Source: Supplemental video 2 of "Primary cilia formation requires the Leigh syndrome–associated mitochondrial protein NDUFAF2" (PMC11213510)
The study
The authors ask whether NDUFAF2, an assembly factor of mitochondrial complex I linked to Leigh syndrome, has a role in primary cilia. They use human cells and zebrafish injected at the one-cell stage with morpholinos that block ndufaf2 translation, with or without wild-type NDUFAF2 mRNA.

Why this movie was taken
It is one of four videos cited together with the body-shape, eye and heart observations in larvae. The file has no descriptive caption. From the order of groups in the matching figure (control morpholino, ndufaf2 morpholino, p53 morpholino, ndufaf2 morpholino plus mRNA) it is probably the ndufaf2 morpholino larva, but this is not certain. Single panel, transmitted light, no fluorescent marker; dark areas are not a stain. It appears to be filmed off a monitor (screen edge and mouse pointer visible), so shifts of the whole picture may come from the camera or stage. The matching figure is at 5 days post-fertilization; age here, frame interval and scale are not given.

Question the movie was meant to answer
What do the body and heart of a living larva from this group look like, and how does the heart move?

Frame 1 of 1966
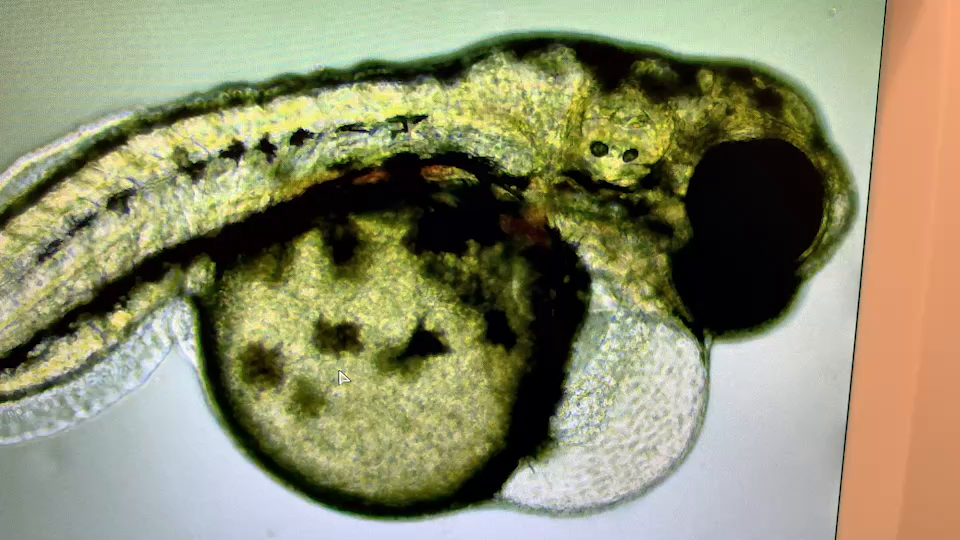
This is a living zebrafish larva in side view, an animal transparent enough for its heart to be watched through the skin. Normally a two-chambered heart sits in a slim pericardial cavity between head and yolk: the atrium collects venous blood arriving over the yolk and the ventricle drives it toward the gills and aorta, while the embryo consumes its yolk. Ndufaf2 helps assemble mitochondrial complex I, and the study asks whether it also supports primary cilia; losing either function could plausibly disturb heart, eye and body shape. The movie tests how this heart moves.

The larva has already accumulated fluid around its heart. The pericardium balloons as a clear sac beneath the head. A pale, grainy band along the front of the yolk toward the throat lies where a stretched heart would be, but it shows no distinct chamber outlines. The yolk remains large and rounded, the trunk bends downward toward the tail, and no inflated swim bladder or protruding jaw is evident; at 5 days, this would suggest delayed or abnormal development, but the age is unknown. Reddish patches along the upper yolk are probably blood, perhaps pooled. The ear with its two otoliths and the heavily pigmented eye have formed, and melanophores line the flank and yolk. Edema can follow weak pumping, but also faulty fluid balance or morpholino toxicity, and one still frame shows no beat.

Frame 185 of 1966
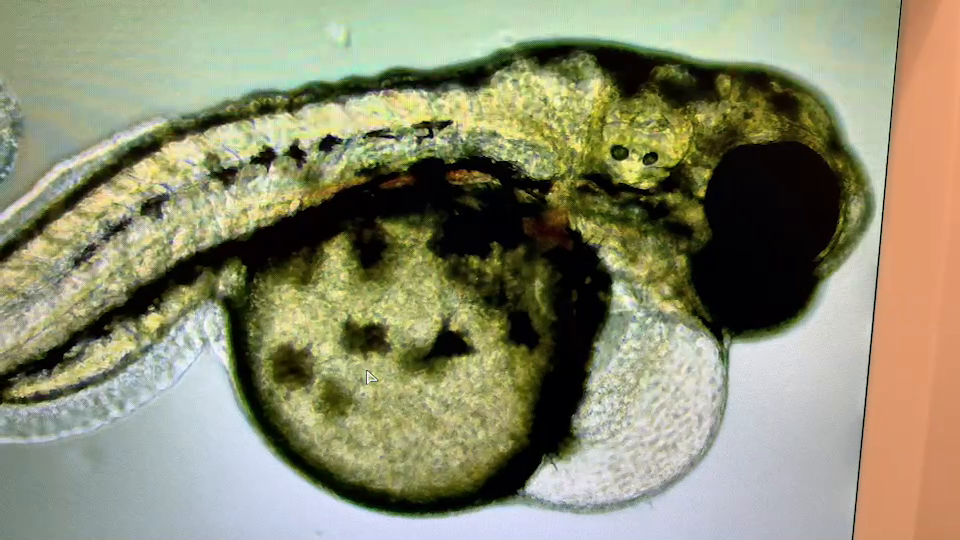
The larva's heart is beating, but slowly. The pale, grainy band stretched along the front of the yolk toward the throat is probably the heart: near frames 37, 105 and 173 its edges shift and its grain fades within about four frames, then recover over roughly the next 16. The mosaic over the clear bulge, probably stretched skin, stays unchanged. One beat therefore comes about every 68 frames, and most of each cycle is spent relaxed. The upper and lower parts move at nearly the same moment, so an order from atrium to ventricle is not resolved.

The larva also twitches once. Near frames 145–153 the hind trunk jerks, head and sac shift slightly with it, and posture returns by 157. Trunk muscle is therefore working, probably driven by spinal motor neurons, and the larva is not fully anesthetized. Slower shifts carry the on-screen pointer along and come from the camera.

Blood stays in the same reddish patches above the yolk and near its front upper edge, probably close to where veins enter the heart, with no visible surge at each beat. The heart itself shows little blood color, so each contraction probably moves little blood. The swollen pericardium keeps its size.

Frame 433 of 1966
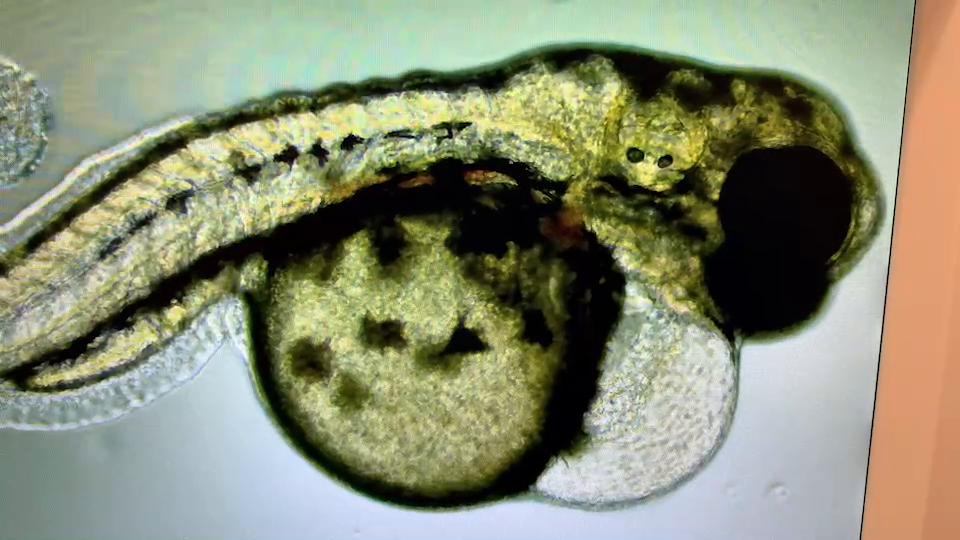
The heart keeps its slow rhythm. The grainy band in front of the yolk contracts near frames 237, 305 and 373, again about 68 frames apart, each time changing within about four frames and then relaxing. The steady spacing suggests that a pacemaker is still setting the rate. The clear part of the sac and the yolk do not move with the beat, so the contraction is confined to the band.

The trunk twitches again near frames 381–389, soon after the third beat: the hind trunk and tail blur and shift, then return within about 12 frames. Head and sac shift with them, so this displacement of the pericardium is not a heartbeat. Between twitches the muscle segments keep their spacing and the remaining drift comes from the camera.

Reddish blood persists above the yolk and near its front edge, and an orange-tinged streak continues along the lower trunk, probably in or beside a large axial vein. The larva has therefore probably made red cells and a vessel to hold them, so a complete lack of blood is an unlikely cause of the edema. Individual cells are not distinguishable and no surge follows the beats, so flow remains unresolved.

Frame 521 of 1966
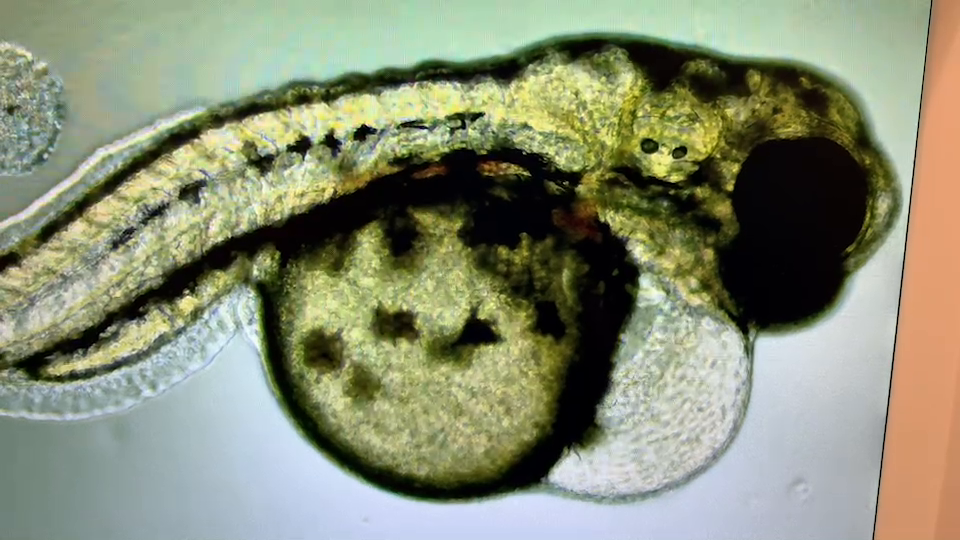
The heart contracts twice in this interval while the body holds still. The grainy band between yolk and throat loses its texture and changes shape near frames 437 and 509, about 72 frames apart; after the second beat it contracts within about four frames and has nearly recovered by 521. Long rests separate the beats, so most sampled moments show a relaxed heart.

The contraction moves little besides the heart. In other zebrafish larvae, a strongly beating heart often tugs rhythmically on the nearby yolk and pericardial wall. Here the melanophores over the yolk keep their shapes and spacing, and the outer pericardial wall keeps its distance from the yolk. The large fluid space probably cushions the heart, and the beat may also be weak; this view cannot separate the two. No trunk twitch occurs.

The reddish blood near the front upper yolk and below the trunk keeps its position and extent through both beats, with no visible surge or emptying. That fits sluggish or pooled blood and little output per beat, but steady flow through a filled vein remains possible.

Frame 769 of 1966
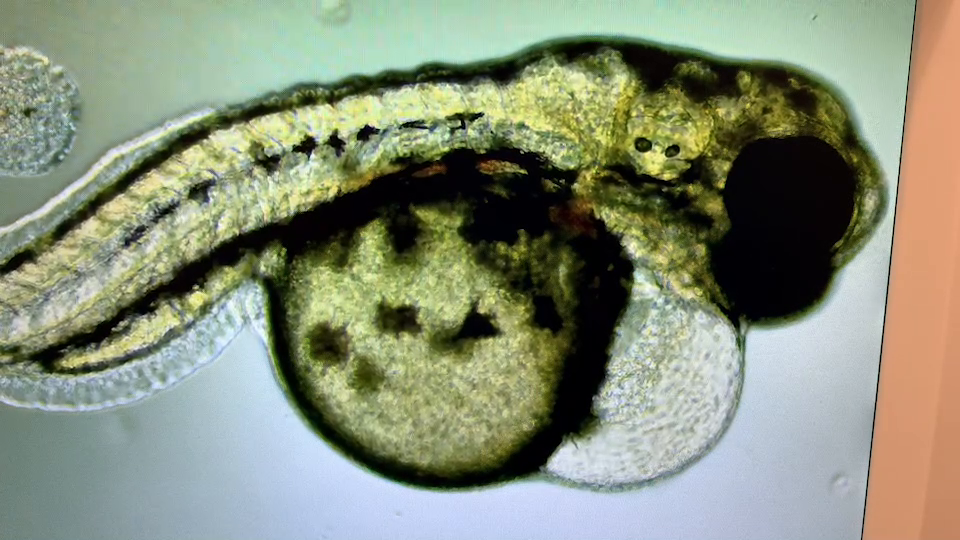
The heart continues at the same slow pace, contracting near frames 577, 645 and 713. At each beat the grainy band in front of the yolk fades and shifts within about four frames while the mosaic over the clear bulge stays fixed. The contracting tissue runs as a narrow strip from the yolk to the throat, so this is probably a heart drawn out between its inflow and outflow ends, a shape common in other edematous larvae. A compact, looped pair of chambers is not evident.

The trunk twitches once, near frames 677–681, between the second and third beats. Hind trunk and tail blur and shift, head and sac follow slightly, and posture is restored by about 689. A round, fin-textured body behind the back blurs at the same moments, so it may be the larva's own curled tail tip. The beats on either side keep their spacing, so the twitch does not visibly disturb the rhythm.

The reddish blood keeps its place near the probable venous entry, without visible filling or emptying. Slow changes in apparent size include fins, yolk, sac and otolith spacing together and come from the camera. The tissues remain translucent, with no spreading opacity to suggest widespread death during filming.

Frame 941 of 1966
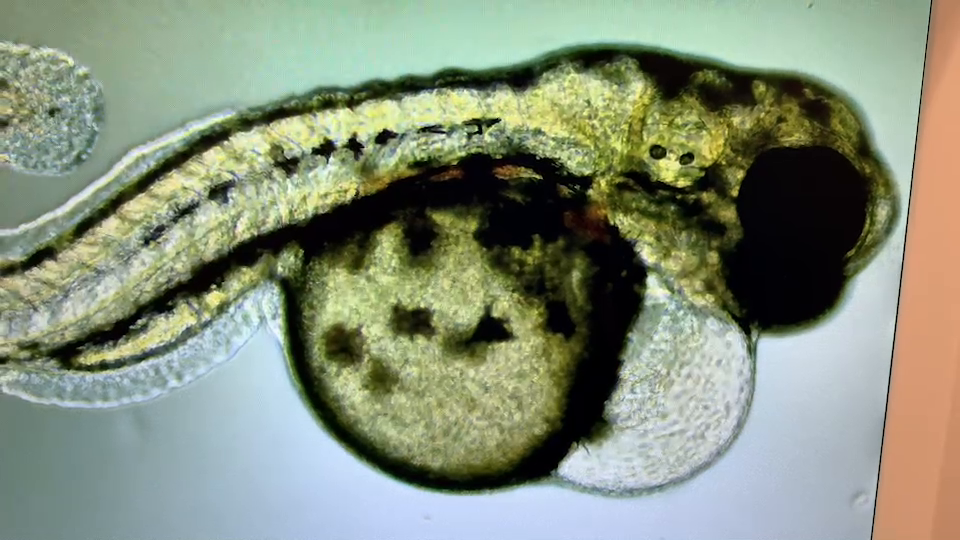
The heart beats three times, near frames 785, 853 and 925, so its cycle is still about 70 frames. The strip from yolk to throat contracts abruptly and relaxes within about 20 frames, then rests for most of the cycle. No faster contraction is visible in either part of the strip, so there is no sign of an atrium outrunning a blocked ventricle, although a chamber hidden behind the pigmented yolk edge could be missed.

The trunk twitches near frames 837–845. Hind trunk, ventral fin and the round body behind the back blur together, then return by about 849; their shared motion supports reading the round body as the tail tip. The anterior yolk melanophores barely move, so the bend is concentrated behind the yolk.

The orange-tinged streak between trunk muscle and yolk keeps its length and color outside the twitch, with no pulse of blood at the beats. Slow or stalled flow would look like this, but so would steady flow through a full vein. In other work, zebrafish larvae can survive without a working circulation (PMC5944013), so muscle that still twitches does not show that this slow heart pumps well.

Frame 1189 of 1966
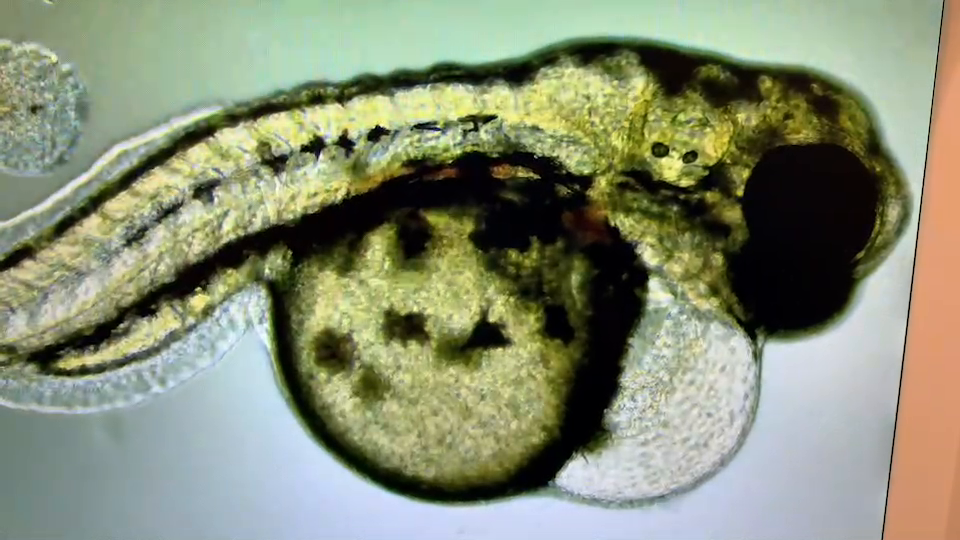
The heart contracts near frames 1069 and 1141, 72 frames apart, and a beat due near 997 probably coincides with a body twitch that hides it. The grainy strip between yolk and throat changes shape at each beat and then relaxes. The yolk melanophores, which would be carried along if a strong beat rocked the yolk beneath the skin, keep their shapes and mutual spacing, and the reddish blood at the probable venous entry neither empties nor fills. A slow heart that moves little blood would fit.

The trunk twitches twice, near frames 997–1005 and 1169–1177. Each time the hind trunk and the tail jerk and blur, the head and sac follow slightly, and posture returns within about 16 frames. The twitches come less often than the heartbeats and involve the trunk, so they are a separate motor activity.

The slight enlargement of the animal by the end includes trunk, ear, yolk and sac together, so it comes from the camera rather than from swelling. The yolk stays large and smooth-edged, with no leak or collapse. Its size probably reflects slow use of stored nutrients, through general delay or poor circulation, but yolk uptake is too slow to judge here.

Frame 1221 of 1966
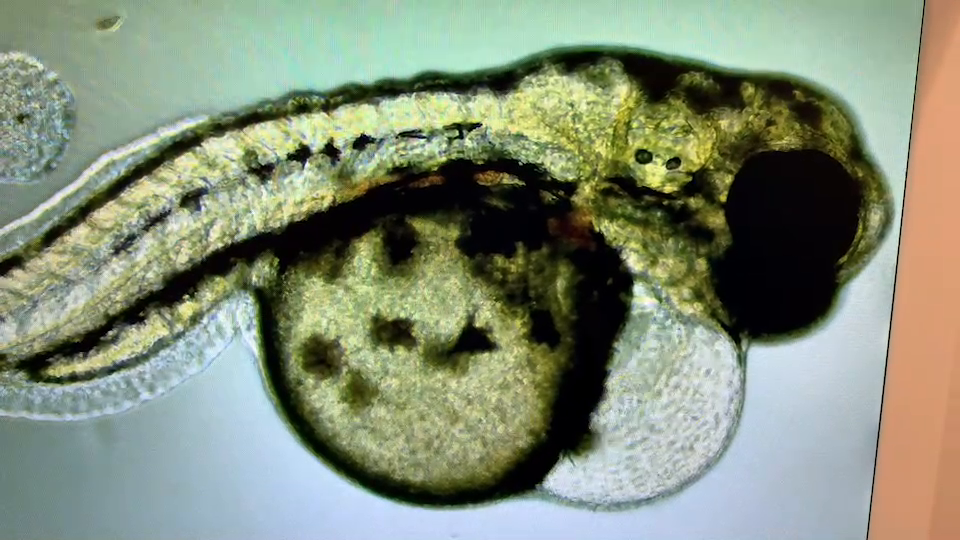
The larva's head and trunk are still over this short interval, but its heart contracts once. Near frame 1213 the grainy strip in front of the yolk fades and shifts, 72 frames after the previous beat, while the mosaic over the clear bulge holds its pattern. The interval is shorter than one cardiac cycle, so a single contraction is all that would be expected.

The eye does not turn relative to the two otoliths in the ear, and the throat and lower jaw show no gaping or breathing-like movement, while the whole animal drifts with the screen edge. Immaturity, poor health or light anesthesia could each explain this stillness. Heart muscle generates its own rhythm, so the heart can beat while eye and jaw are quiet. The reddish blood at the probable venous entry stays put through the beat.

The retinal pigment layer is well developed and blocks the light. The dark lobe below the near eye is probably the other eye, offset by a slight roll of the head, so the combined dark outline should not be taken as the size of one eye.

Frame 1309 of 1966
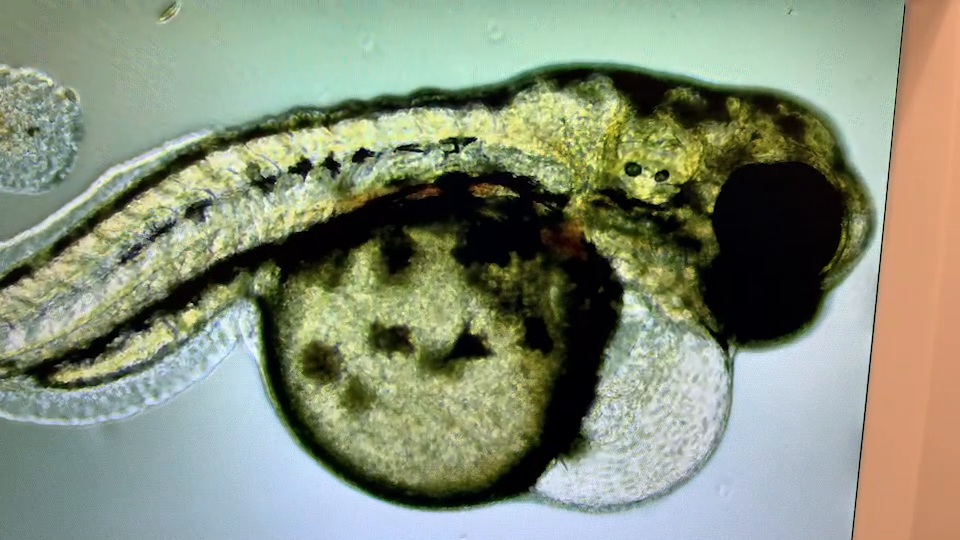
The heart contracts near frame 1285, again 72 frames after the previous beat, while the trunk rests. The grainy strip between yolk and throat changes shape and recovers, but the clear bulge, throat and yolk do not follow it. The beat is therefore local to the strip, as expected for heart muscle working inside a fluid-filled sac.

The water around the larva is not still either. Small oval bodies beyond the back change position and direction relative to the larva and to each other, probably swimming ciliates, although drifting particles are possible. They are outside the animal and say nothing about its circulation.

The reddish patches above the yolk keep their outlines between the melanophores. They are probably gaps in the pigment that expose one underlying blood-filled vessel or pool, rather than separate clots. Their constancy through the beat fits pooled blood or very little output, though a vessel kept full by flow would look the same. The pericardium remains distended.

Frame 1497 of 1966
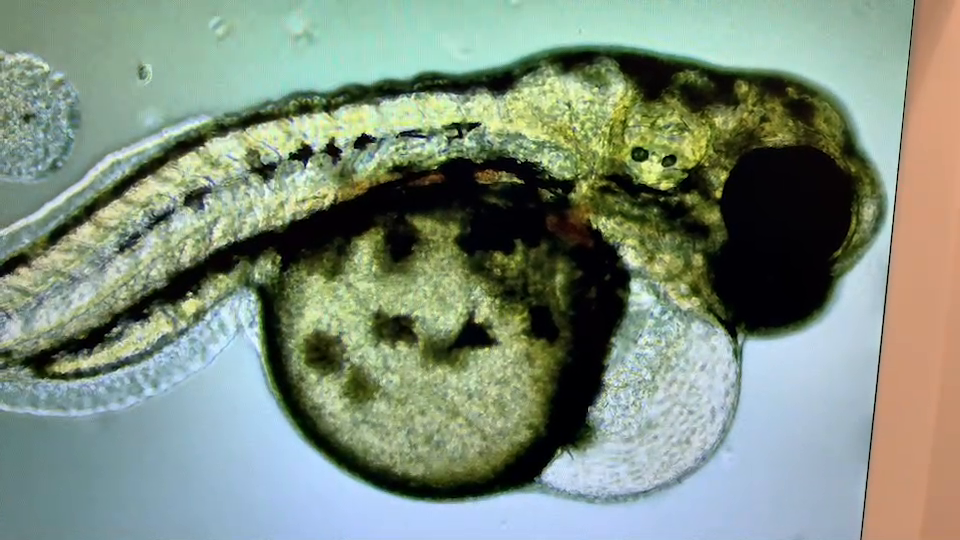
The heart beats near frames 1357 and 1429, keeping its 72-frame spacing, and the trunk twitches between them. At about frames 1369–1377 the hind trunk and tail jerk, head and sac shift slightly, and posture returns by 1381. The second beat arrives on time, so the twitch does not visibly reset the rhythm. The reddish blood at the probable venous entry shows no consistent filling-and-emptying sequence. The pericardium stays distended, while small bodies in the water again change position relative to the resting back.

The ear adds a clue about cilia. Its two otoliths remain separate and hold their spacing. In other zebrafish work, otolith precursor particles tether to the tips of hair-cell kinocilia at the two ends of the early ear, forming two otoliths (PMC3555896). Two distinct otoliths therefore argue against a severe early failure of ear cilia, but leave milder defects, or defects in other organs, possible. The otoliths look similar in size and sit close together, which may reflect delayed ear growth.

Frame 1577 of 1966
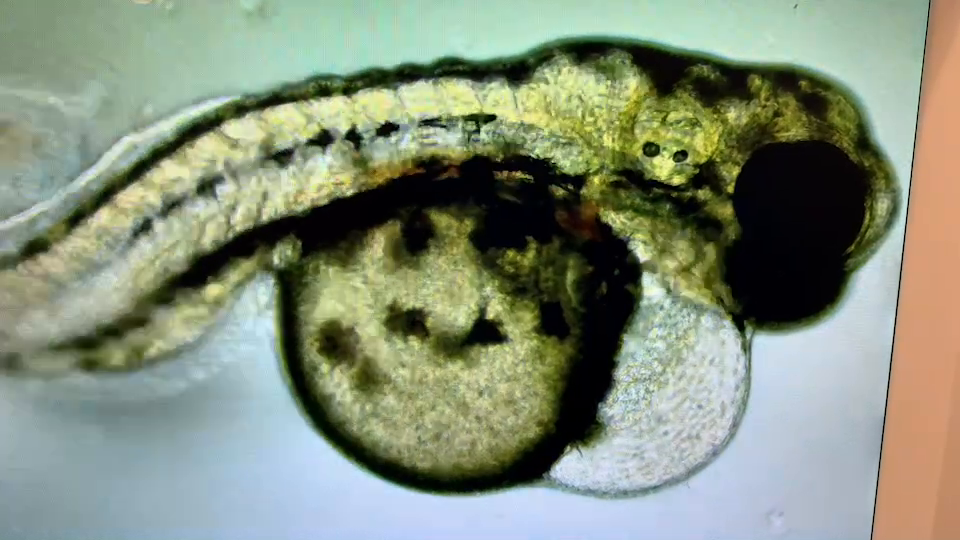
The heart contracts once more, near frame 1509, and later in the interval the larva begins a larger tail flick. After resting through frame 1569, the tail tip behind the back blurs by 1573, and by 1577 the hind trunk and both fin folds blur too, while the eye, otoliths and pericardial sac stay fairly sharp. Motion that starts in the tail and spreads along the hind trunk, with the head still in focus, points to trunk muscle contracting rather than a disturbance of the whole dish. The round body behind the back blurs with the hind trunk, as in the earlier twitches, which again fits the larva's own curled tail tip.

The blood above the yolk also looks different: the orange streak seems to reach farther forward, while the middle reddish patch shrinks. A slight roll of the body would alter which blood shows between the melanophores, so this is not evidence of flow, and it fits the idea of one underlying vessel or pool. The pericardium remains distended. The next heartbeat would be due just after this, when body movement begins to mask the heart.

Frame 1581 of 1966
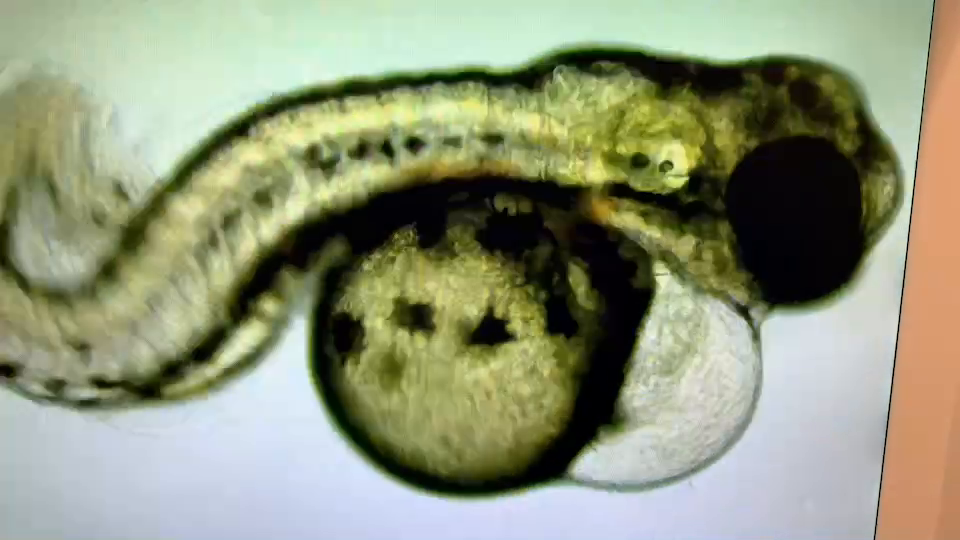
The larva flicks its tail far more strongly than in its earlier twitches: within four frames the hind trunk bends sharply, and the tail sweeps up behind the back as a blurred arc, while the head and yolk shift and roll much less. The steeper trunk and the changed angle between trunk and yolk show real bending.

Trunk muscle is contracting over a long stretch of the body, probably driven by spinal motor neurons. What triggered it is not visible. In other vertebrate muscle, stored phosphocreatine and glycolysis can power a brief burst, so one flick does not show that complex I is working normally.

The lobe below the eye disappears as the head rolls, supporting its reading as the other eye. The pericardium stays distended. A heartbeat is due about now, but it cannot be told apart from the body movement, and blood near the venous entry looks different probably because of the roll.

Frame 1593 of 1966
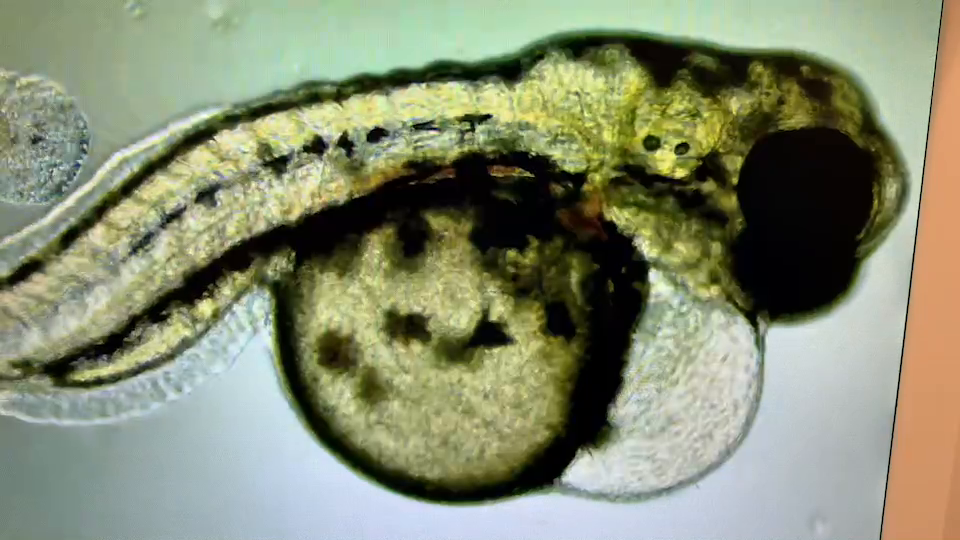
The larva's trunk relaxes and the flick ends. The tail, still a blurred arc at the start, swings down from behind the back, and within about eight frames the trunk is back to its gentle downward slope, where it stays. Because the trunk returns to this curve, the bend is probably its built-in resting shape rather than sustained contraction. Muscle relaxation needs ATP to detach myosin and pump calcium back into stores, so these fibers probably still have usable energy. Elastic recoil of the notochord, or opposite-side muscle, could restore the posture. Repeated swimming strokes are not evident.

The head rolls back too: the other eye's lobe reappears below the near eye, and red blood shows again above the yolk and at the probable venous entry. That return with posture supports roll, not flow, as the reason the blood looked different. The pericardium stays full. This interval covers only about a sixth of the slow cardiac cycle, and body movement covers most of it, so the lack of a separate heartbeat here says nothing about the effect of the exertion on the heart.

